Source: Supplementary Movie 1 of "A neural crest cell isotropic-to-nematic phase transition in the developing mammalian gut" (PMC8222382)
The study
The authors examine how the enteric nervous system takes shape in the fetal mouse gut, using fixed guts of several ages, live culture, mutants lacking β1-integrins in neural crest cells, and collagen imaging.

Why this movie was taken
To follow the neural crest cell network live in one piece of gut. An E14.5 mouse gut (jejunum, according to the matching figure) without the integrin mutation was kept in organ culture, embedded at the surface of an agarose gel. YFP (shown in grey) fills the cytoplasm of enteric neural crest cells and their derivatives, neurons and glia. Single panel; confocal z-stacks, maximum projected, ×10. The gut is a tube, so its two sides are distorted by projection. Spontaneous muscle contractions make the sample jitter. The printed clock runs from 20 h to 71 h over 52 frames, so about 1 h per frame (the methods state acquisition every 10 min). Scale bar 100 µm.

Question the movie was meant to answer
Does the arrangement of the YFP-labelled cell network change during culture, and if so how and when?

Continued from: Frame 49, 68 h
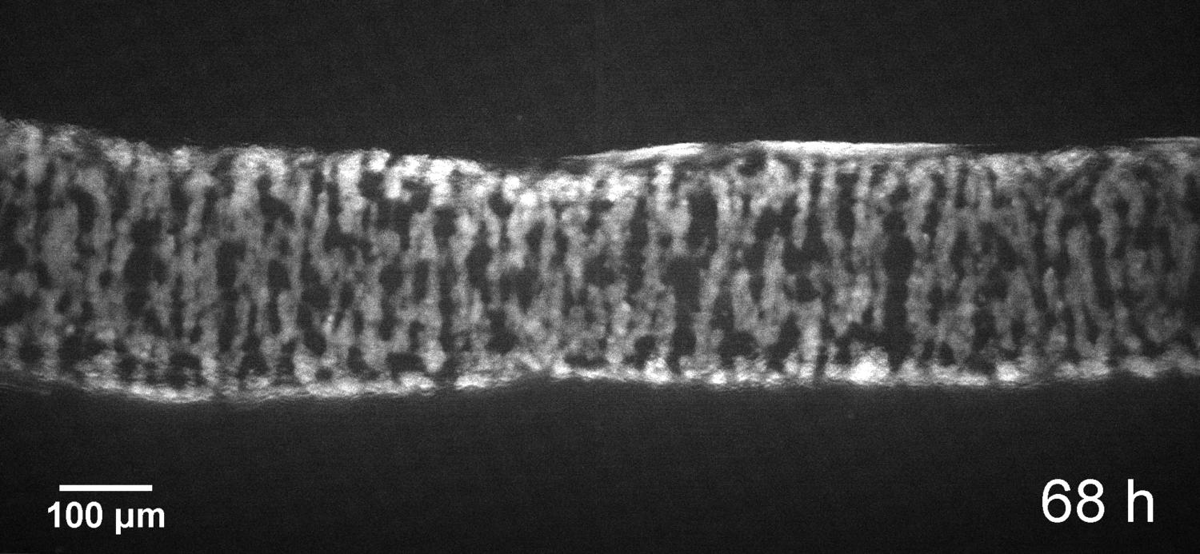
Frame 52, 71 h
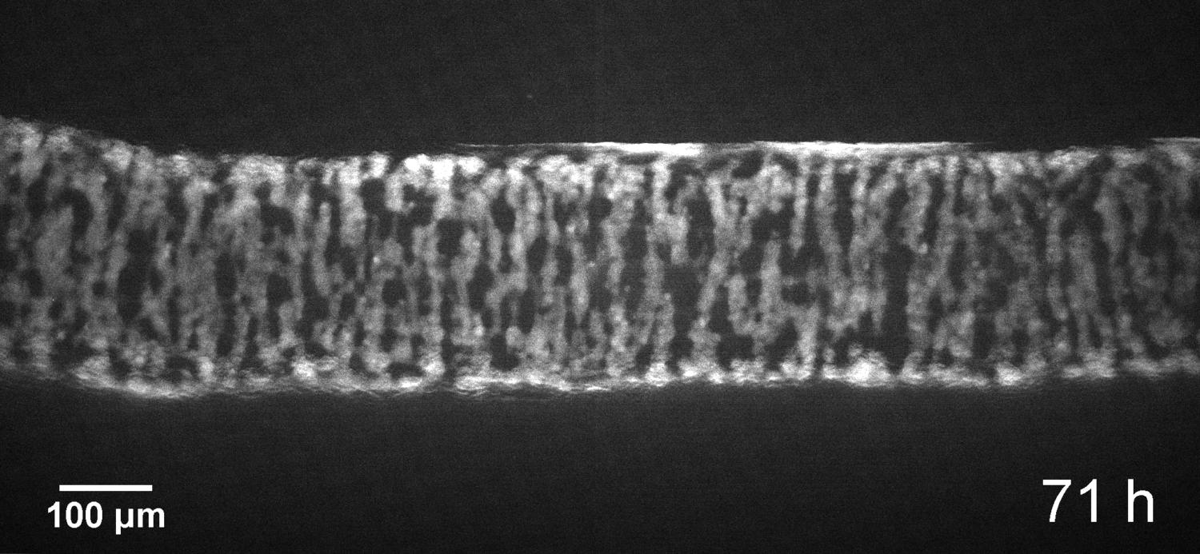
The crest cells keep their circumferential order through the end of the recording, and release of the contraction shows how well it withstands strain. The wall pinched at 68 h regains its width by 69 h, and strands that were crowded and hard to trace there reappear as parallel bands around the gut with slender gaps between them. These persist to 71 h despite a slight dent at 70 h. Their return within an hour is mostly elastic recovery of the wall rather than new cell rearrangement. Elsewhere, the tall landmark gaps and their flanking strands barely change.

Over the whole culture, then, the cells turned an unoriented honeycomb into circumferential bands. The bias emerged from about 33–35 h, a few hours earlier mid-segment, was similar along the segment by 42–44 h, and strengthened until about 60 h. Gaps first changed shape and then joined, probably as cells withdrew lengthwise links and adhered along the remaining strands. Cross-links and rounded gaps remain, without separate ganglia, though the bands could be their precursors: in fetal mouse gut, ganglia become stretched around the gut, with fibres running lengthwise between them, by about E16.5 (PMC8206791). Muscle, collagen or repeated strain could supply the cue; this movie alone cannot distinguish them.

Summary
Enteric neural crest cells form a connected network in the fetal gut wall, where they and their derivatives build the enteric nervous system. At 20 h the YFP-labelled cells made an unoriented honeycomb. By 27 h they were remodelling it gap by gap, bridging some gaps while others became rounder. A circumferential bias emerged from about 33–35 h, a few hours earlier mid-segment than toward the wide end, was similar along the whole segment by 42–44 h, and strengthened until about 60 h. Gaps first became elongated around the gut; then, between about 43 and 57 h, they joined end to end as lengthwise links disappeared, so that separate gaps became roughly a third fewer while the labelled share of the wall changed little. The bands were crowded by a local contraction at 68 h, reappeared by 69 h and persisted to 71 h. Cells probably withdrew bridges and adhered along the remaining strands. Circular muscle, collagen or repeated strain might guide them, but none was measured. Cross-links and some rounded gaps remained, without clearly separate ganglia; the bands may be ganglia in the making.

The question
Yes: the network's arrangement changes, and the movie shows this clearly for this one gut. Crest cells go from an unoriented honeycomb (20 and 27 h) through partial circumferential order (41 and 48 h) to parallel bands around the gut (62 and 71 h). The change is gradual, beginning at about 33–35 h and levelling off near 60 h; both times are approximate because contractions disturb single frames. The orientation matches that of ganglia in the fetal mouse gut, set in the midgut between E14.5 and E16.5 (PMC8206791). Persistence through wall relaxation argues against momentary squeezing. How it happens is only partly answered: gaps join and links are lost or gained, but individual cells cannot be followed. The guiding cue, any requirement for β1-integrin, and whether timing matches development in vivo are not tested here.

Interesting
1. Alignment starts before gaps merge: the gaps reach about half their final elongation by 39–41 h, when their number has hardly changed, and most joining follows from about 43 to 57 h. Cells may first stretch or slide along a circumferential cue and only later let go of lengthwise links. Confidence is moderate, because gap counts depend on where a gap's edge is drawn. Following single photoconverted cells, with and without N-cadherin blockade, would test this.

2. Order appears almost together along the segment, with mid-segment leading by only a few hours. This fits a cue, or a competence to respond, that matures along the whole segment at about the same time better than a wave. Confidence in the small lead is low, since imaging depth and motion differ along the tube. Imaging several guts with labelled muscle and collagen would show whether either becomes circular just before 33 h.

3. The network lengthens along the gut by about 6–8% from 21 to 71 h, mostly after about 41 h, while wall width barely changes. Lengthening, like the lengthwise stretch that contractions produce in mouse gut (PMC8206791), would oppose circumferential elongation of gaps, which favours active rearrangement by the cells. Confidence is moderate, since tracking relies on the changing network itself; a sparse label in muscle alongside YFP, with contractions blocked by nicardipine in some guts, would test it.

